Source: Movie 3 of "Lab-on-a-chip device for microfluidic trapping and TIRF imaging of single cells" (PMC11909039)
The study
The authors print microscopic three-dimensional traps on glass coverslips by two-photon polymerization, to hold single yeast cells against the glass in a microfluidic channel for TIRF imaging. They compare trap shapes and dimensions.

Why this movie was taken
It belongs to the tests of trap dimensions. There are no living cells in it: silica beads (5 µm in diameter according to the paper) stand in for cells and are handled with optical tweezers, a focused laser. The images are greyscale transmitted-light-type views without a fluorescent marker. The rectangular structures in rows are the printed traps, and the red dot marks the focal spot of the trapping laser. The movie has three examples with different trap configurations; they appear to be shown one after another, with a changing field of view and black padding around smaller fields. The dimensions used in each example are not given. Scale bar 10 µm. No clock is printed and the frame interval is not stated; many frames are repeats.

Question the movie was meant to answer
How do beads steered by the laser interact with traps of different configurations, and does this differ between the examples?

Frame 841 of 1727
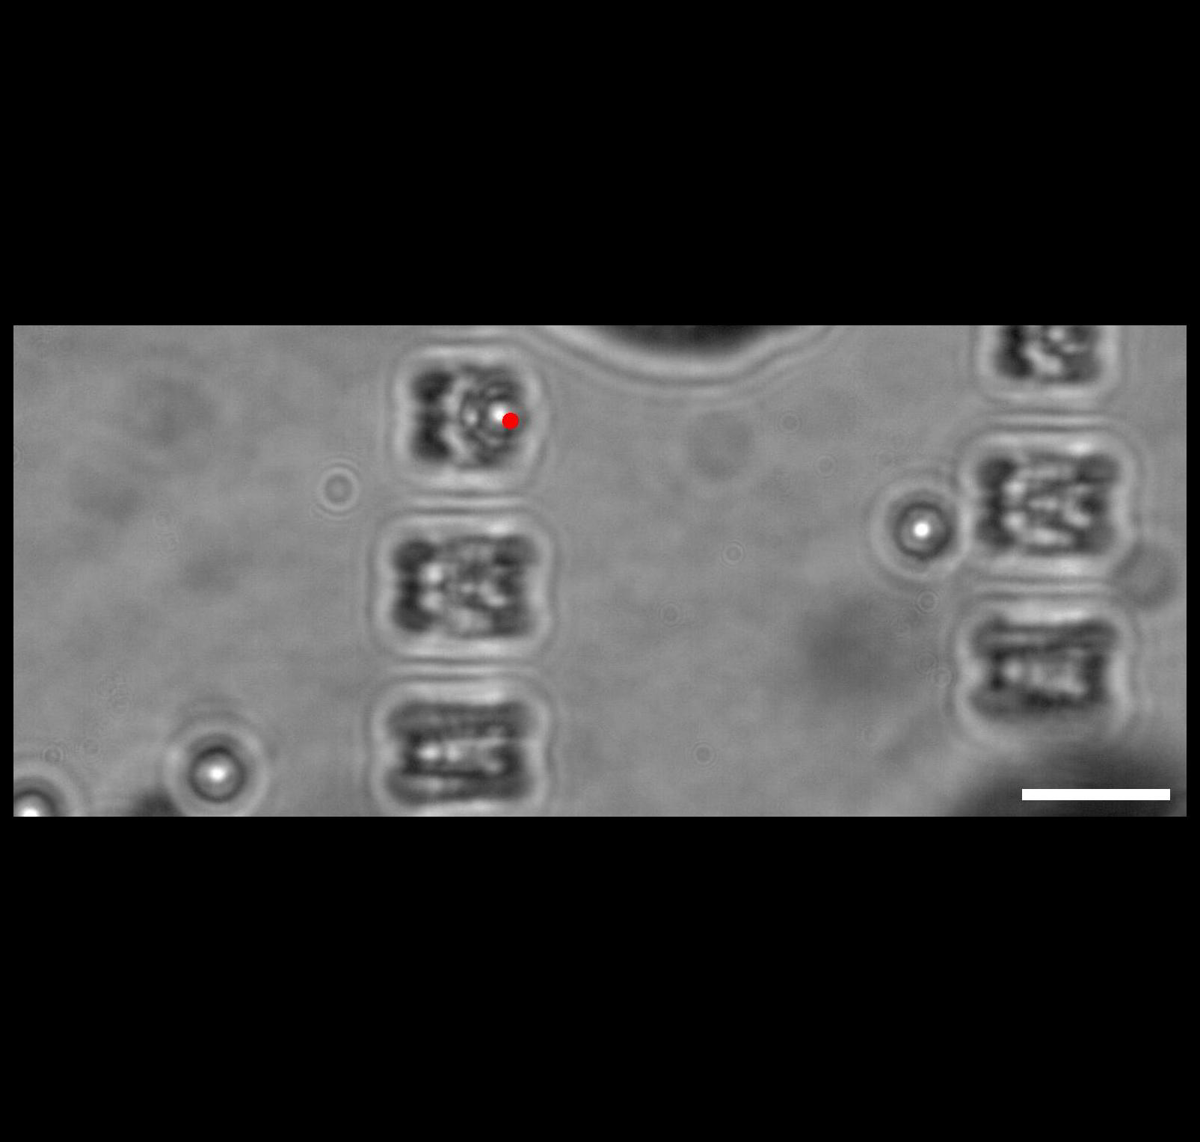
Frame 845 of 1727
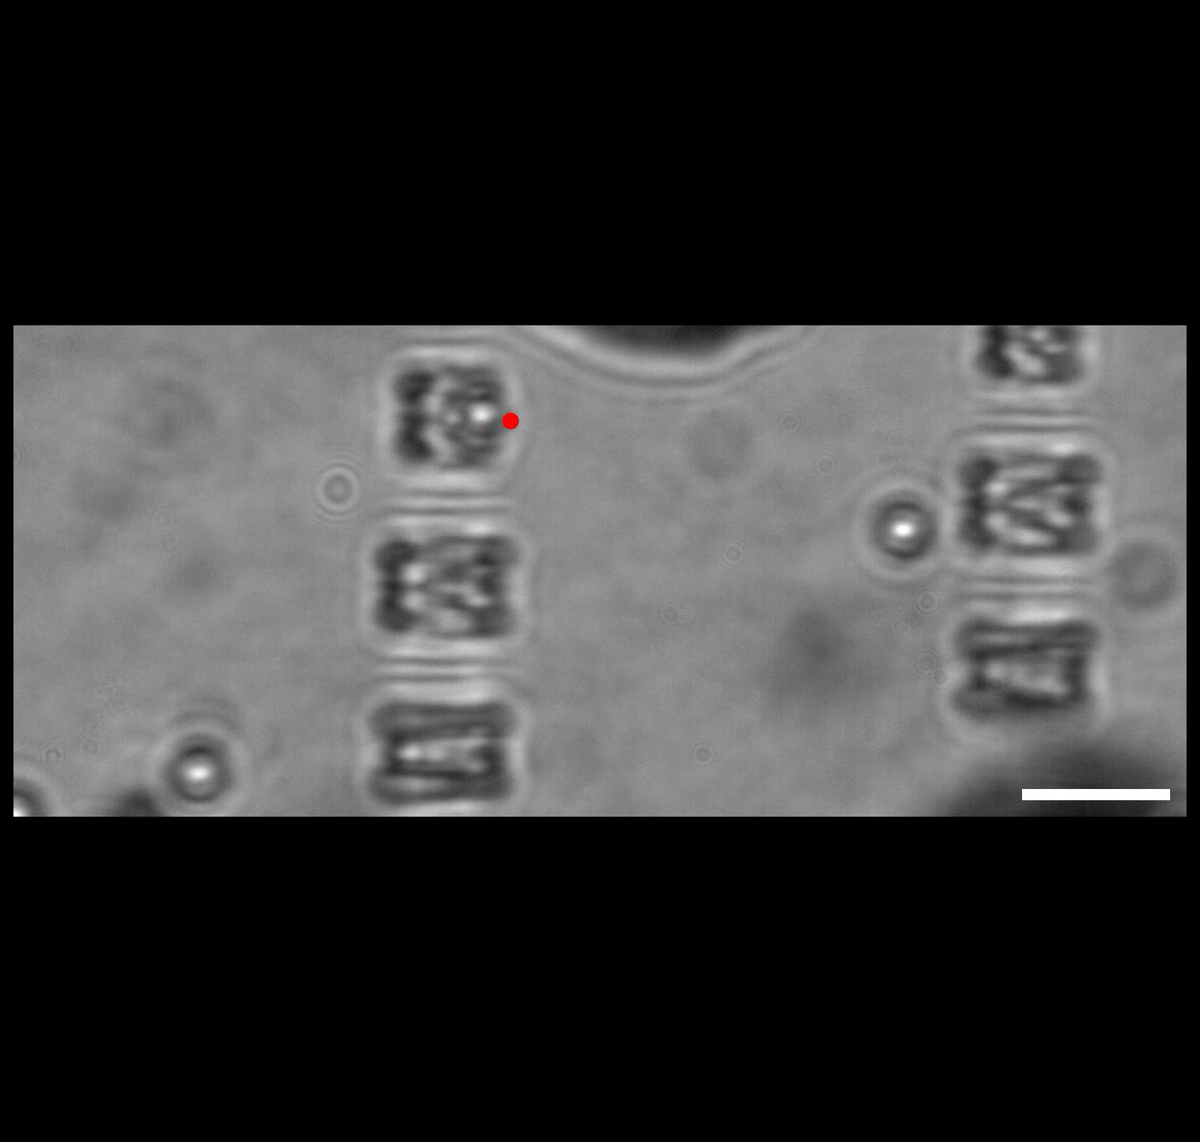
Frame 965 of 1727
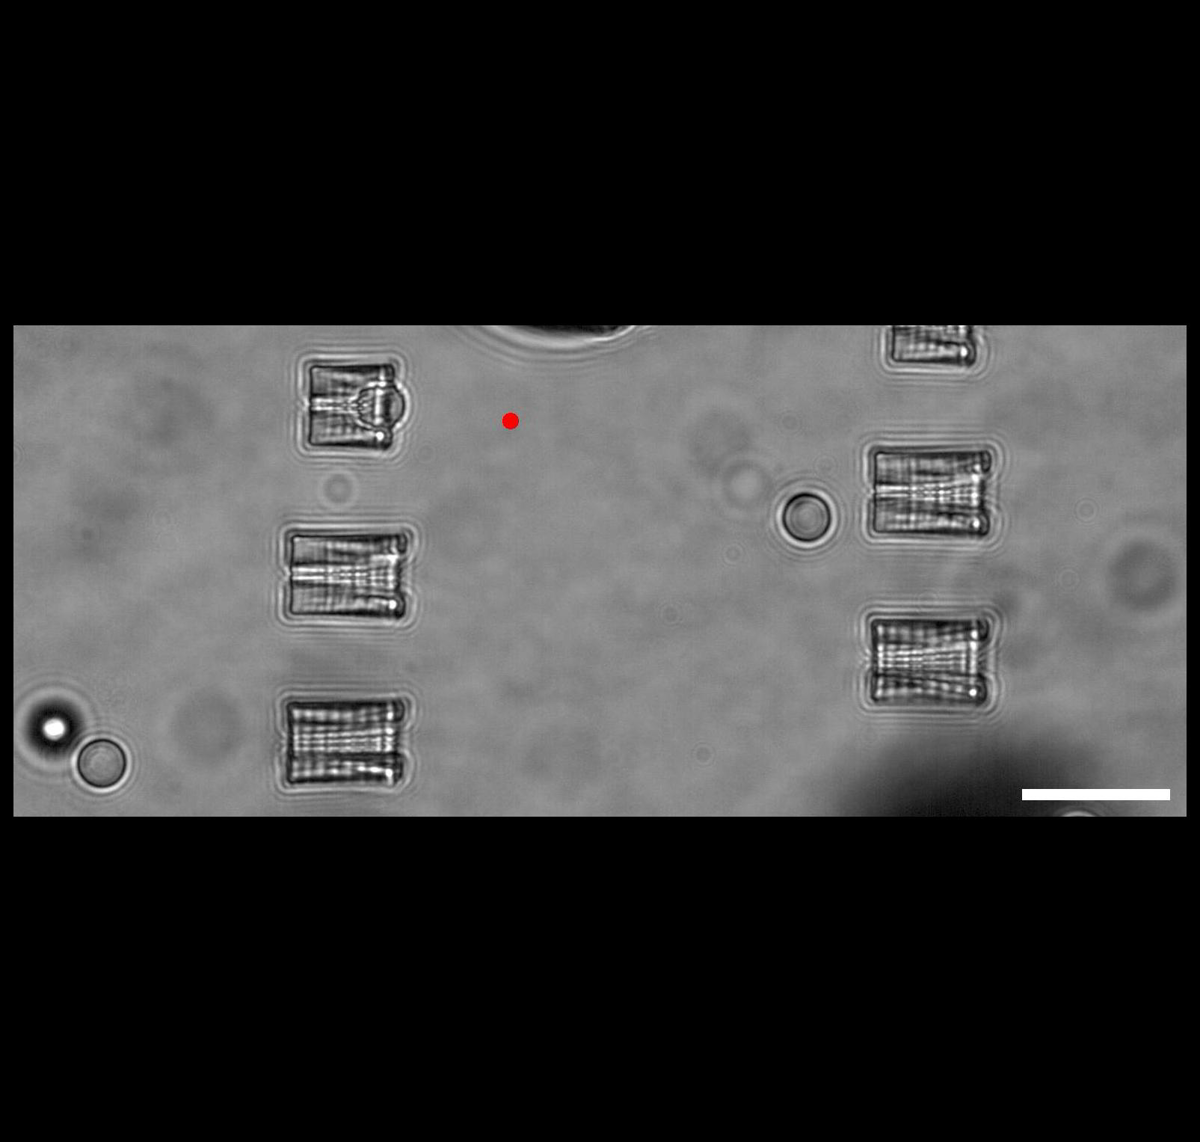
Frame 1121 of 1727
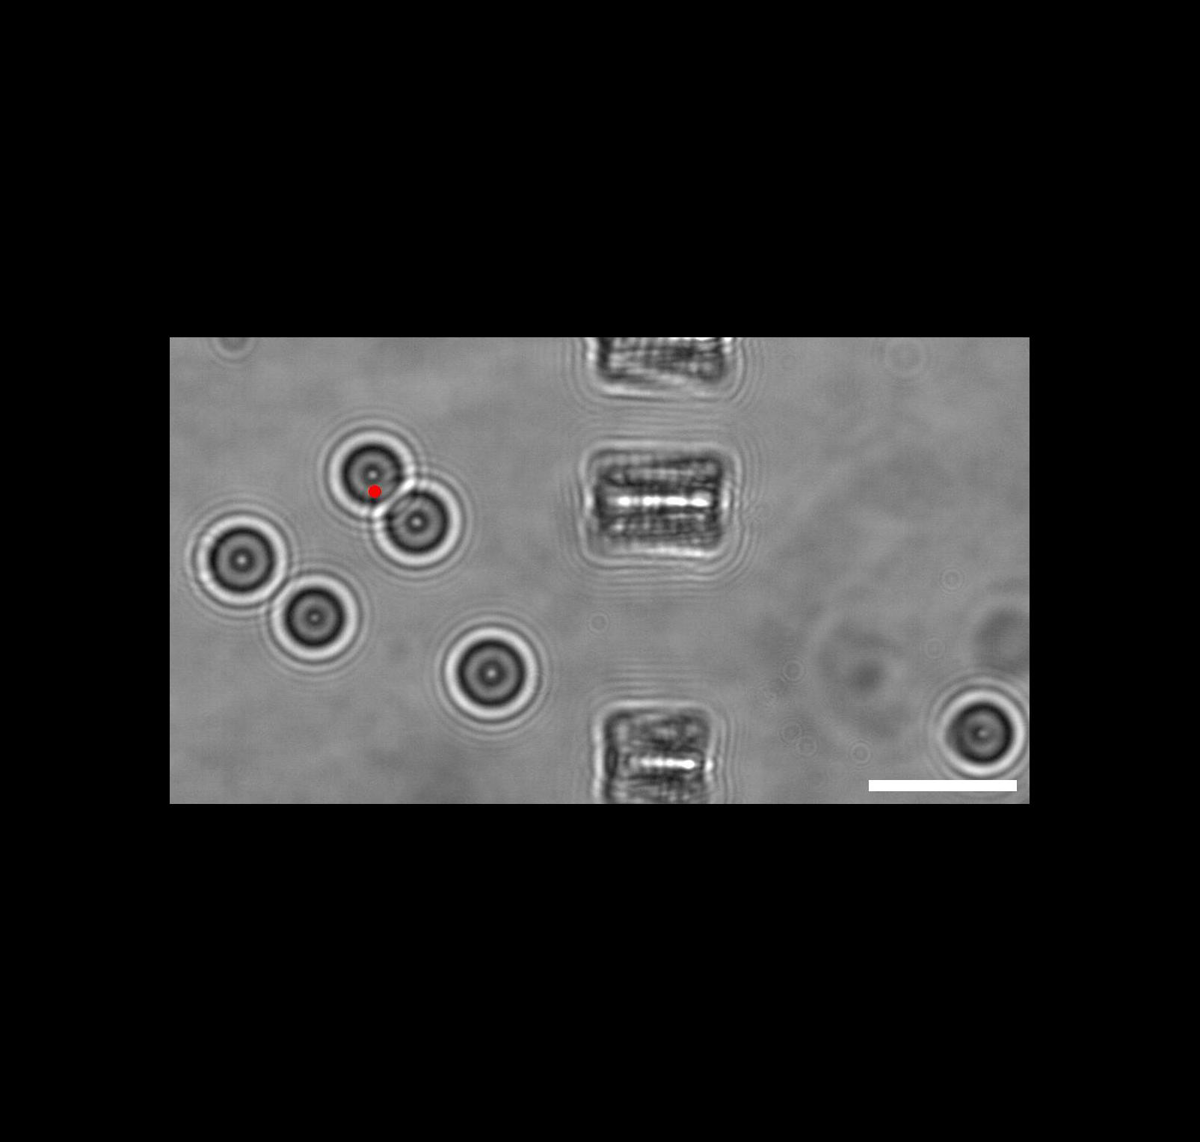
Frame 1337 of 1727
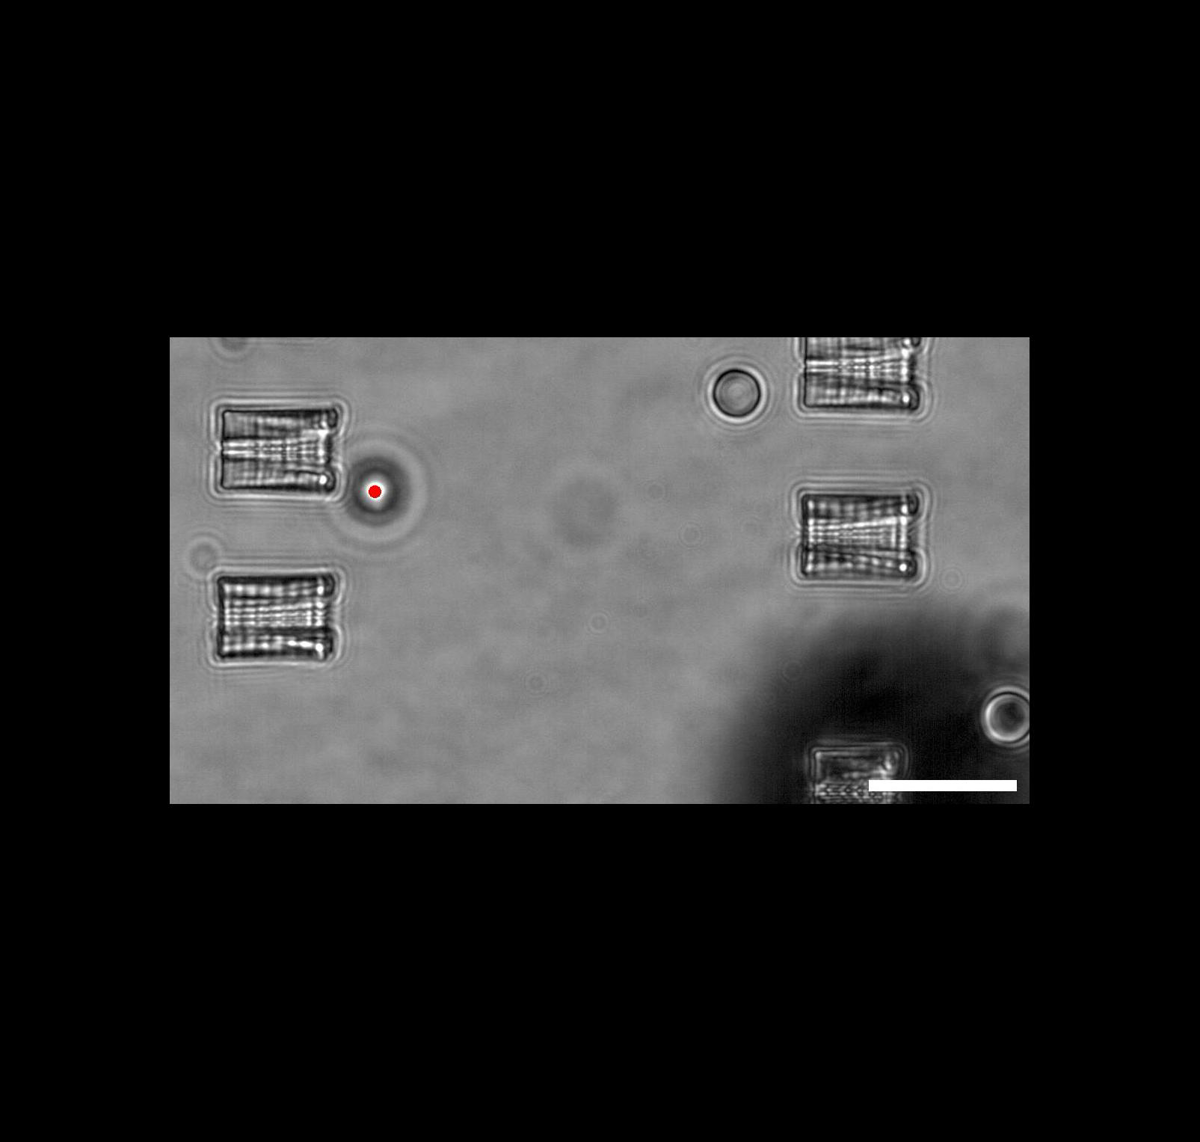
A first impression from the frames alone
A bead drifts toward the laser from about 10 µm away, beyond the reach of the optical gradient. Between frames 1121 and 1131 the pair and the other resting beads do not move, so the stage is still. In that interval the outermost bead shifts almost 1 µm, nearly along the line to the laser. By frame 1180 it has gained roughly 4 µm relative to its neighbours, in about the same direction. It has also lost their bullseye rings for a thinner outline, so its height has changed before the snap. A gradient trap normally acts within about a bead radius of the focus. Inference: laser heating of water, glass or polymer could drive convection, thermo-osmotic slip or thermophoresis toward the focus. A loose bead carried by chance drift remains possible, but the defocused bodies seen elsewhere seem to drift the other way along this axis. If real, tweezer loading involves a force other than optical gradient, and yeast could be warmed.

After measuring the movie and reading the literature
Loose bead drifts near laser before optical capture
In one of one capture seen, a loose bead creeps about 3 µm roughly toward the laser spot while its neighbours stay put, but it slows as it nears and the last stretch happens during a stage move, and without a laser-off control the movie cannot tell ordinary drift from a laser-driven flow.

Three controls that would settle this do not exist in the material: the laser off, the laser at another bearing, and a known power and clock. The capture approach is seen once (1 of 1), so no general claim about beads or yeast follows.

What is seen is real. With the stage still (frames 1126-1165), stuck neighbours hold position to a few nanometres per step, while one loose bead moves 2.6 µm, every one of 13 steps in the same x direction, and its distance to the laser falls from 10.0 to 7.4 µm.

What the bead does is not what a simple pull centred on the focus would give. It slows from 0.094 to 0.043 µm per frame and its heading turns from 35 to 9 degrees while the laser lies at 28-30. That argument is weaker than it looks: the bead is also closing on a stuck neighbour, and distance and gap shrink together, so the slowing cannot be assigned to either. The reported height change belongs to the next step. Ring patterns stay constant until 1168; fading and lifting come while the operator moves the stage about 6 µm, bringing the bead under the laser. That last step looks like ordinary optical capture.

I then looked for other loose bodies. This check went partly against plain drift. Of four near the glass or focal plane, four have some motion toward the laser: the captured bead, a barely moving neighbour (0.24 µm), and two in example 2, at about 37 and 17 µm on opposite sides, which move in opposite x directions at once. Their headings miss the laser by 16-39 degrees, and the two in example 2 are elevated, changing focus and beside resting beads. Of three high blurred bodies, two move away and one passes by. Uniform drift alone therefore does not cover everything; height-dependent flow might, and so might inflow to a heated spot with return flow above.

That second pattern is known: PMC7644619 reports it near a laser-heated spot, weakly even without an absorber. Typical tweezer heating is only 1-2 °C per 100 mW and glass cools it. The source text, supplement and the figures viewed do not mention the approach.

Verdict: motion confirmed; cause untested. I put drift followed by normal capture at about 45%, direct optical force about 25%, laser-driven flow about 22%. Warming of yeast is not tested. By the scale bar the beads look about 3 µm, not 5, so distances carry doubt.

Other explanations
1. Direct optical force in the wide cone below the focus: about 25% for the still phase; likely for 1171-1183. For: resting and captured beads lie on opposite sides of the focal plane, and M lifts and gains 2.5 µm on neighbours. Against: no lift and falling speed at 10-7.4 µm; cannot explain B at 37 µm. Cone geometry and NA are inferred/unknown.
2. Laser-heating flow (convection, thermo-osmosis) or thermophoresis: about 22%. For: 4 of 4 low bodies move partly toward the laser, 2 of 3 high ones away. Against: M slows on approach (though PMC7644619 beads also slow and stop near a heated spot); headings are 16-39 deg off bearing for B, C and S; 1 of 3 high bodies passes by instead of moving away; usual heating is 1-2 °C/100 mW with glass as heat sink, and a no-absorber control gave only 0.04 µm/s at 75 µm. Untested: whether the polymer or the dark blob absorbs.
3. Brownian wandering: about 5%; 13 of 13 steps one way, scatter 0.02-0.03 µm/step against net 2.6 µm.
4. Stage, focus or tracking artefact: about 3%; excluded in the still phase by fixed neighbours.

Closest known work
PMC7644619 (passages opened): nearest. Laser heating moves beads near the substrate toward the spot with return flow higher up, weakly even without absorber; beads slow and stop. Differs: 808 nm, 180 mW, many tracks, controls, model. What would be left as new here is only the setting (tweezers over printed polymer traps), and that is not demonstrated.
PMC10623636 (passages opened): particles enter an optical trap along a cone, with hydrodynamic effects; 200 nm particles.
PMC5700206 (passages opened): trap heating 1-2 °C/100 mW, governed by water, reduced near glass.
PMC12462561, PMC8901786: abstracts only.

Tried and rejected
Correlation tracker lost M in the stage move; replaced. My earlier use of bead B relative to its neighbour (1.5 µm) is withdrawn: that neighbour's fit wobbles by several px; raw bright-centre positions are used instead. My earlier claim that example 2 shows independent one-way drift is narrowed, because body C moves the opposite x way. C before about 950 is poorly fitted. Example 3 smudge centroids are clipped at the box edge before 1147 and after about 1156; only direction used. Frame rate from jitter rejected. Example 1 blurs stay fixed in the image when the stage moves, so they give no test.

